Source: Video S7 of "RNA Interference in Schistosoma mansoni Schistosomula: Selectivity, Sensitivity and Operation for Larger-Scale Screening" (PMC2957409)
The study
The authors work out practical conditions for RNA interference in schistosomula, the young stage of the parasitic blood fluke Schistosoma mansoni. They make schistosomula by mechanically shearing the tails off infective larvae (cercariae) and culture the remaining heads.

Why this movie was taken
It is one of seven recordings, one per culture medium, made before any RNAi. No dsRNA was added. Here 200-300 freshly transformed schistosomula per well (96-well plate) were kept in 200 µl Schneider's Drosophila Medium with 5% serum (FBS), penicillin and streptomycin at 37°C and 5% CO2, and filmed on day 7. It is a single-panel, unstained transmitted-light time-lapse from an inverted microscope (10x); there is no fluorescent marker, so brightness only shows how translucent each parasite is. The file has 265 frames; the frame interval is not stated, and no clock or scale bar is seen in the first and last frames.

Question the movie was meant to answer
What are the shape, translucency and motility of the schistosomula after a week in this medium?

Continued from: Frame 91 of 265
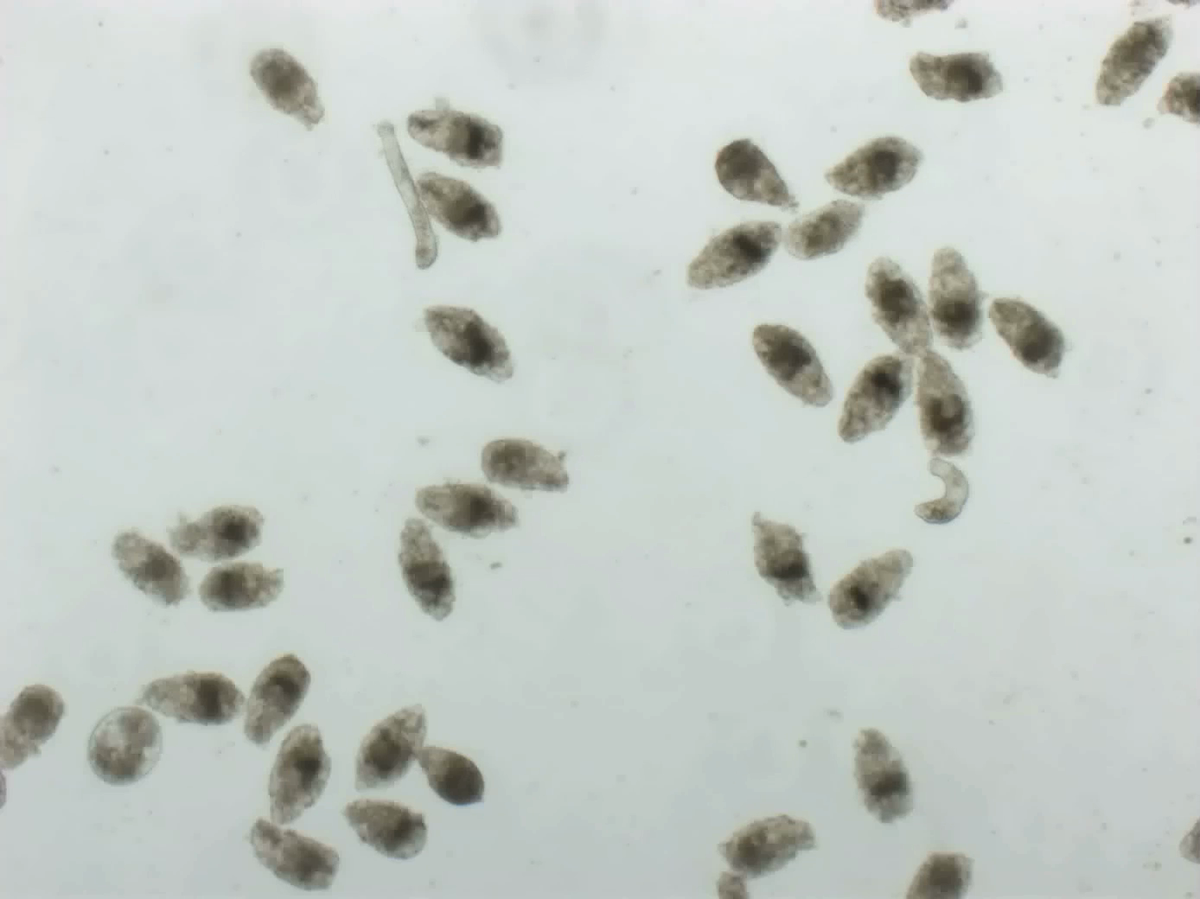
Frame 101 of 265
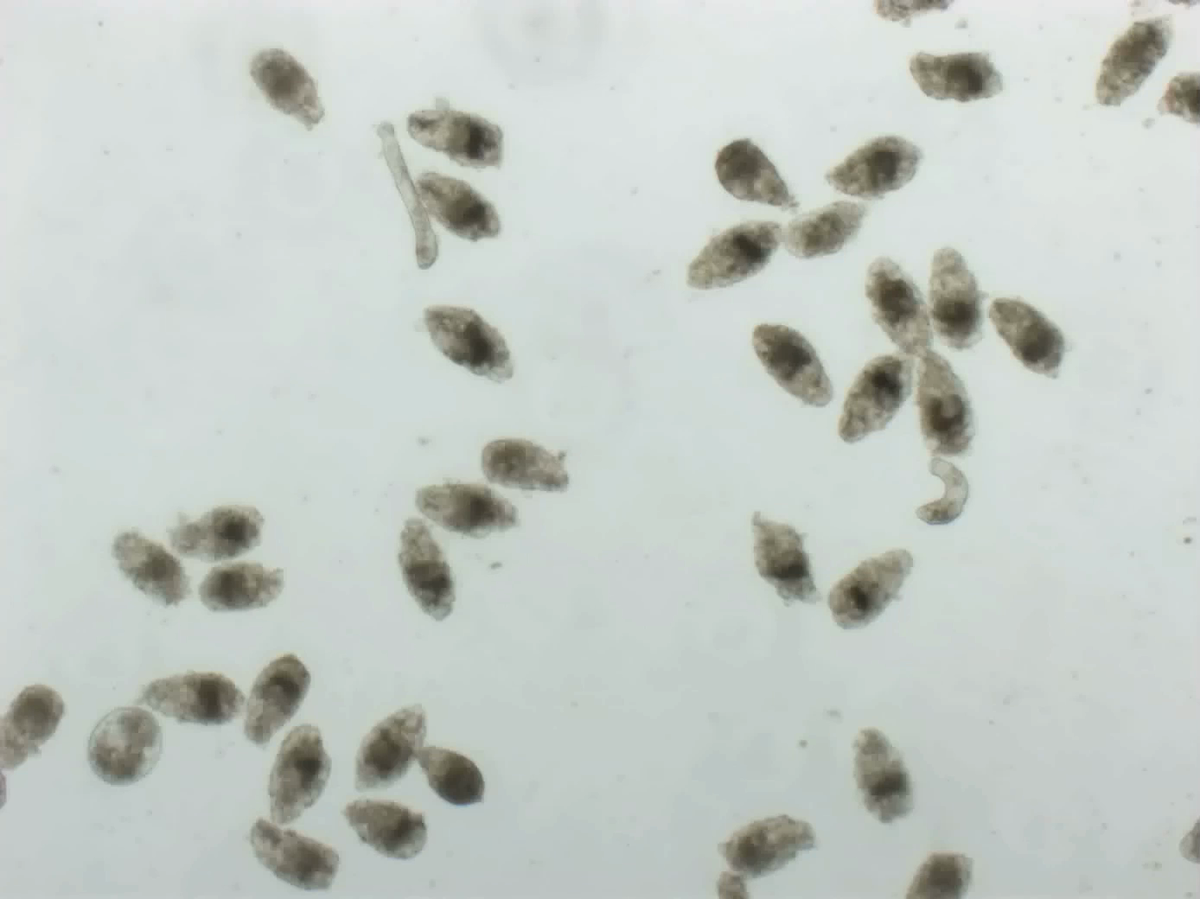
The pale granular larva in the group of four swings back, and this time its outline changes too: it rotates by about 3° within the first few frames and is left deformed by 2-3%, while the neighbour it rocks returns without measurable change of shape. A body that deforms is more likely to be driving the motion than one that only turns, so this plump, granular larva is probably alive and contracting weakly.

The translucent larvae are nearly at rest. The slender larva keeps its extended, tube-like form and small terminal knob, and the curved larva's free end still drops very slightly, so its hook is opening more slowly than before. Their body-wall muscles are probably close to a steady balance between circular and longitudinal tone, though passive rest in a relaxed posture would look the same. Since both moved earlier, this lull fits intermittent activity better than loss of viability, and it cautions against scoring a larva as dead from a short stretch of stillness.

The other granular larvae and the round, rimmed one do not contract. Because even motile larvae are almost still here, that adds little to the case for death or paralysis.

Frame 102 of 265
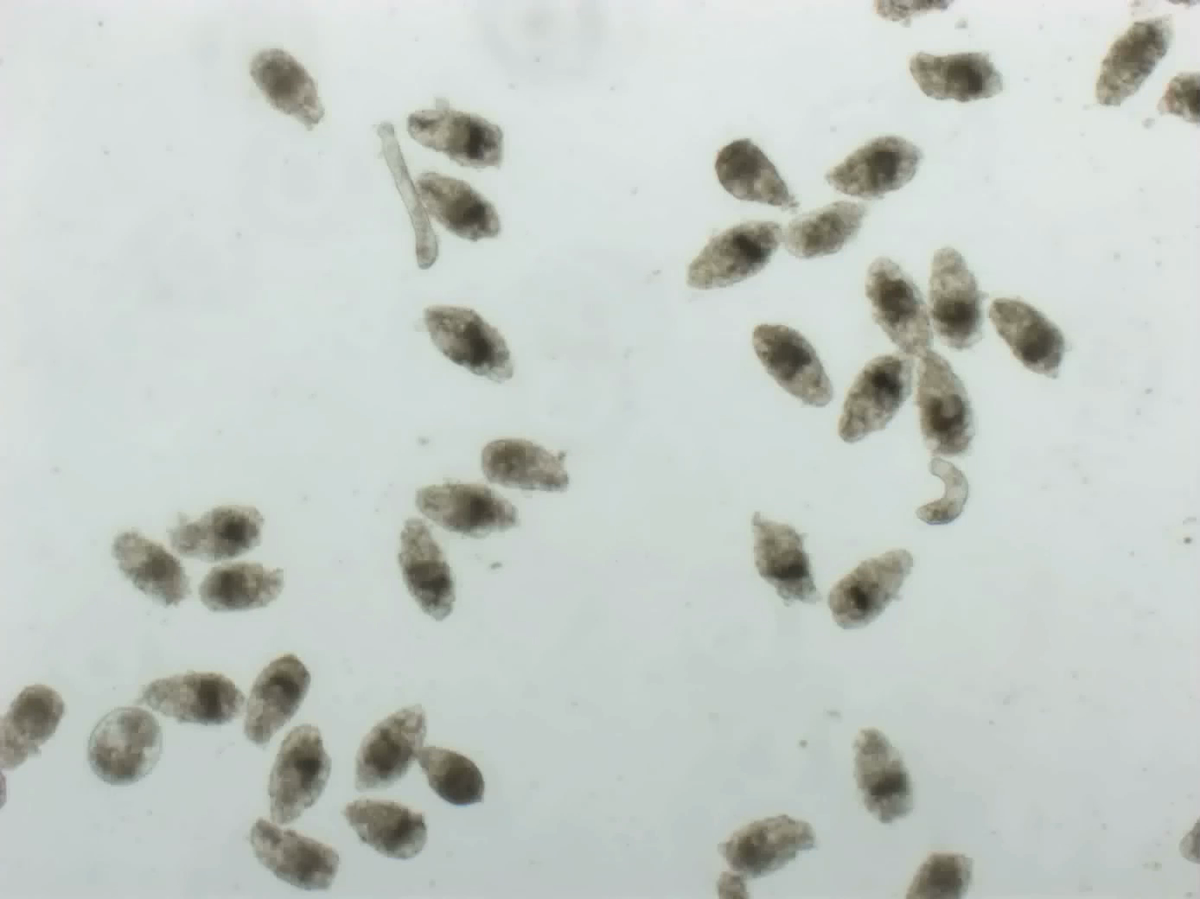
The larvae do not visibly change over this single-frame step. The slender larva keeps its extended tube shape and small terminal knob, and the curved larva keeps its open hook beside the opaque neighbour. One more frame cannot show whether their muscles are holding tone, resting or still relaxing slowly.

The granular larvae keep the same ragged outlines and dark internal patches. Small differences in their fine texture are no larger than compression flicker, so they should not be read as twitching or further tegument breakdown. The round, rimmed body also keeps its size, with no sign of swelling or bursting. With every larva known to move equally still, this step says nothing new about which of the others are dead or paralysed.

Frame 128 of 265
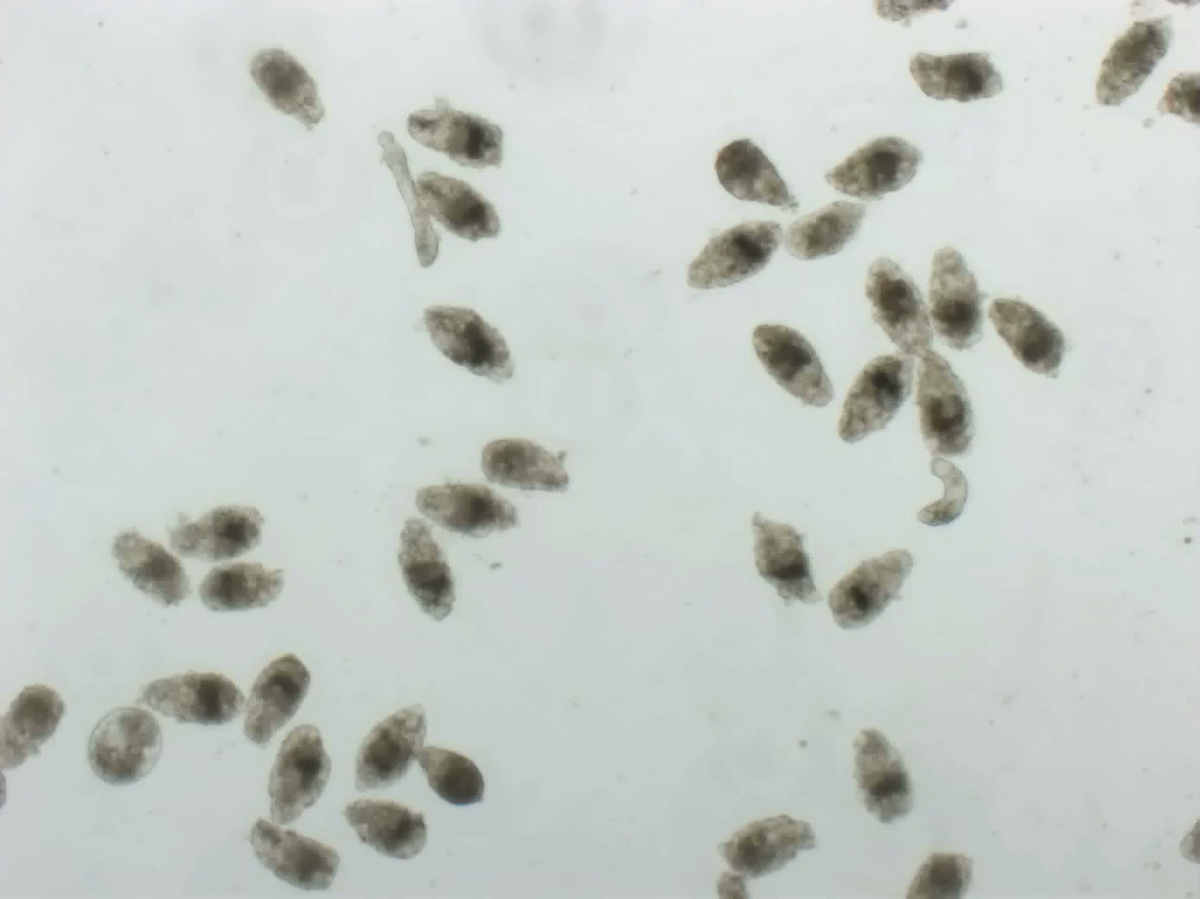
A plump, granular larva visibly twitches, so granularity and loss of movement do not always go together. The palest of the group of four swings by about 6° within a few frames late in the interval, deforms by roughly 4%, and has eased about halfway back by the end. The neighbour it meets is rocked nearly 4° the other way with no measurable change of shape, so it is probably pushed. Weak, intermittent body-wall contraction is the likeliest cause, since drift would turn both bodies without deforming either. Known from drug tests, schistosomula can be dark and granular yet still motile and stain as alive (PMC2910722).

The slender larva ends its pause and shortens by about 8%, confirming that its stillness was rest and not loss of viability. It holds its tube shape at first, then draws its knobbed end back through the middle of the interval, and a narrow neck forms behind the knob with a broader shoulder below it. Longitudinal fibres are probably pulling that end in while circular muscle tightens at the neck. The far end keeps its rounded bulb and barely moves, so this is local reshaping and not crawling.

The curved larva finishes its slow opening and settles in an open hook. The other granular larvae and the round, rimmed one show no contraction.

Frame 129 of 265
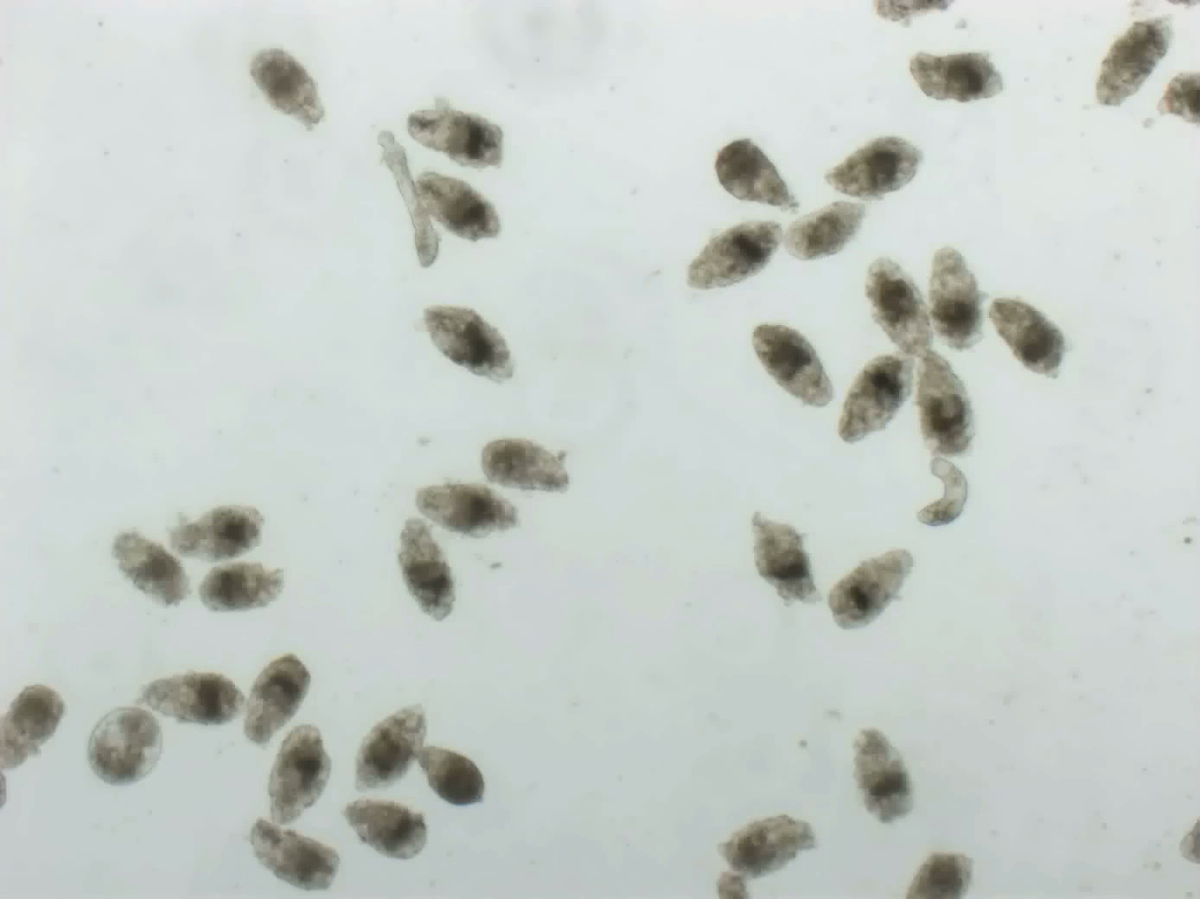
No larva visibly contracts or relaxes over this single-frame step. The slender larva keeps the posture it had just reached, with its knobbed end still drawn in behind a narrow neck and its far end slightly wider than the stretch beside the opaque neighbour, so its body-wall muscles have neither reversed that shortening nor visibly carried it further.

The curved larva keeps its open hook. The granular larvae keep their surfaces and dark internal patches, including the pale one that had just twitched, whose return is too slow to see in one frame. The round, rimmed body keeps its size, so there is no sign of new tegument breakdown or swelling. Because the slender larva's last contraction developed gradually over many frames, one frame is too short to tell a pause from slow movement, and it adds nothing on which of the still larvae are dead or paralysed.

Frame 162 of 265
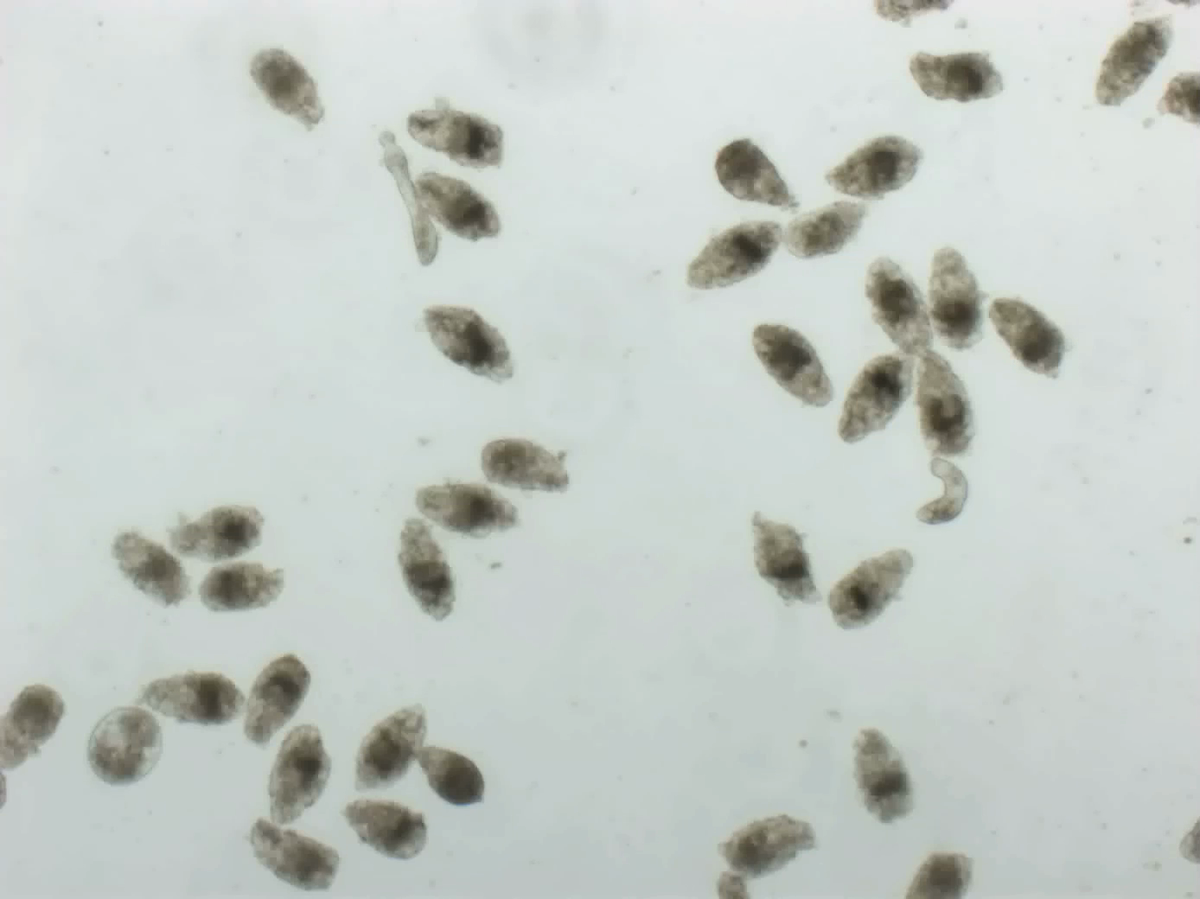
The slender larva makes only a small, local adjustment, reshaping its ends while its middle stays beside the same opaque neighbour. Behind the small terminal knob, the neck looks more sharply set off from a slightly broader shoulder, and the opposite end becomes a little slimmer. Circular muscle is probably tightening at the neck and far end, with the soft, fluid-filled tissue bulging just behind the neck. Total length hardly changes, so there is no full cycle of extension and shortening and no crawling. A slight roll of the body could also alter these outlines.

The curved larva keeps its open hook beside the opaque neighbour, with no clear contraction. Its long rest after the earlier curling fits intermittent activity, although fatigue or declining health could look the same.

The pale granular larva eases back from its twitch over the first part of the interval, and the neighbour it had rocked settles with it, a slow recoil after a quick swing, as expected if muscle relaxes. The other granular larvae and the round, rimmed one do not move or change shape. With so little movement even in the larvae known to be alive, this adds only weakly to the case for death or paralysis.

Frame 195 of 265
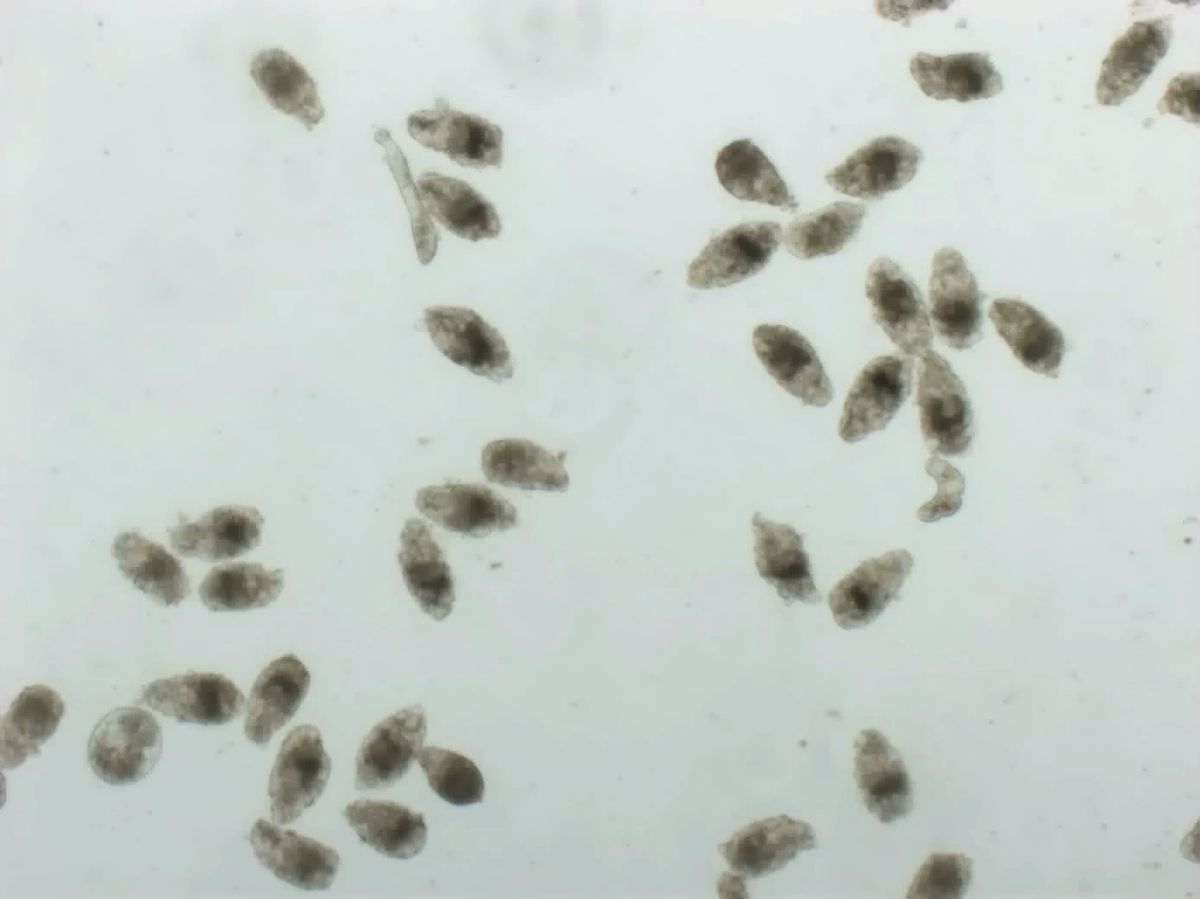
The curved larva ends its long rest with a new contraction, so its stillness was at least partly intermittent activity and not a final loss of movement. It keeps its open hook at first, then fairly abruptly, about midway through the interval, buckles into a kinked, lumpy shape: the smooth outer curve gains a shoulder, indentations appear along the body, and the free end becomes a blunt lobe. It then largely holds this posture. Short stretches of longitudinal muscle are probably shortening while circular fibres pinch between them, unlike the even, one-sided shortening behind the earlier C. The end beside the opaque neighbour stays near it, so this is still not crawling.

The slender larva extends its knobbed end slightly outward late in the interval; the shoulder behind the neck flattens and the front becomes a more even tube, consistent with longitudinal relaxation and circular squeezing. Its far end stays put.

The pale granular larva twitches again at about the same time as the curved larva buckles, swinging by almost 5° in a few frames and recoiling more slowly, with its neighbour rocked the other way. A repeat of the same quick swing and slow return makes weak muscle contraction more likely than a chance knock. The other granular larvae and the round, rimmed one show no contraction, which modestly strengthens the case for death or paralysis in those.

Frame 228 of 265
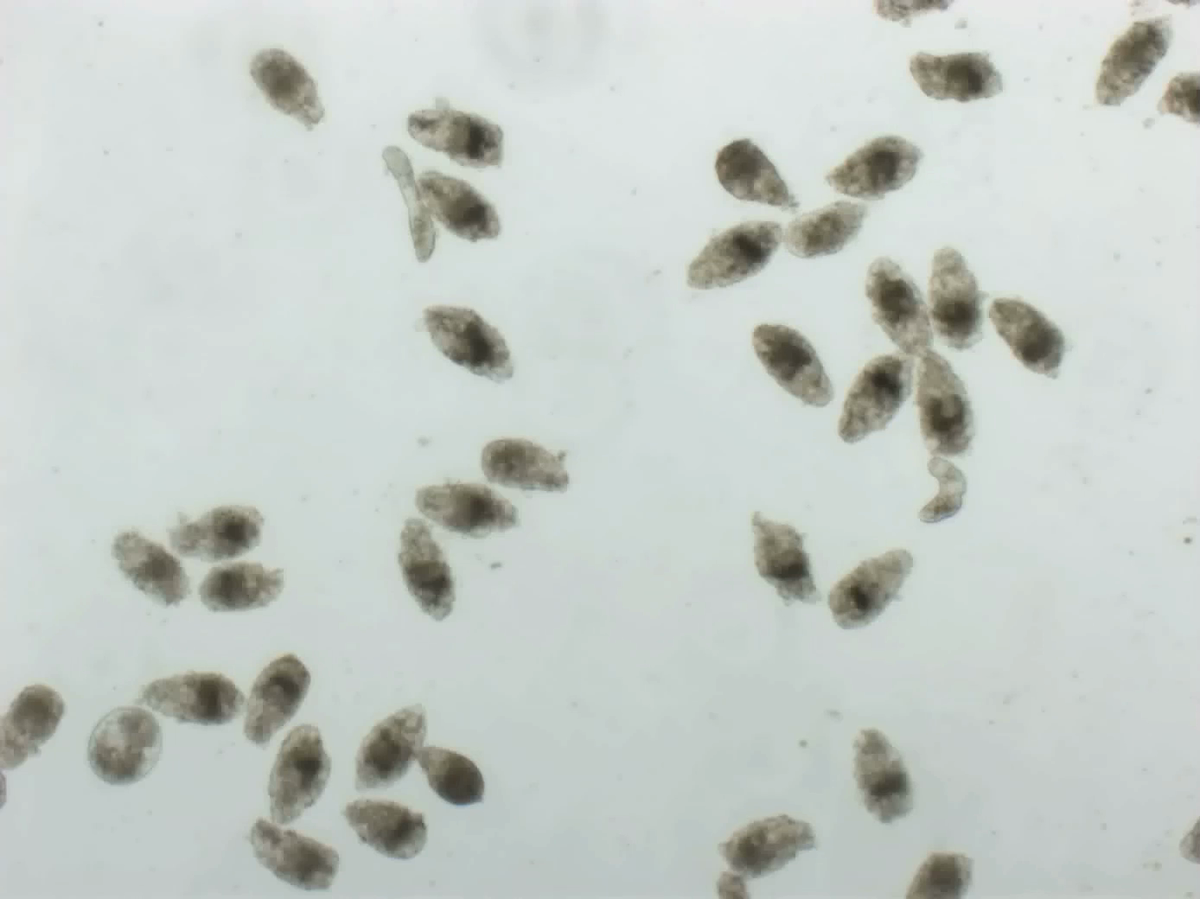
The slender larva now shortens by nearly a fifth, slightly more than it had lengthened in its earlier burst, so its body wall can drive both halves of an extension-contraction cycle. The knobbed end begins to draw back within a few frames and retracts gradually toward the opaque neighbours. The neck widens and the knob merges into a broad, blunt front. Longitudinal muscle there is probably shortening while circular fibres relax, letting the displaced tissue thicken the front. Because the far end barely moves, the larva pulls its front back without advancing its rear, so the cycle still produces no crawling. The knob's disappearance during shortening favours a muscle-controlled shape, though rotation could contribute.

The curved larva stays kinked, but its free end becomes slightly smoother and narrower, consistent with partial release of the local contractions.

The pale granular larva makes a two-part movement: it swings by about 4° one way, then turns past its resting position the other way while deforming by 3% or more, and its neighbour reverses direction with it. A two-way swing with shape change is hard to explain by drift and supports active muscle. The other granular larvae and the round, rimmed one again show no contraction.

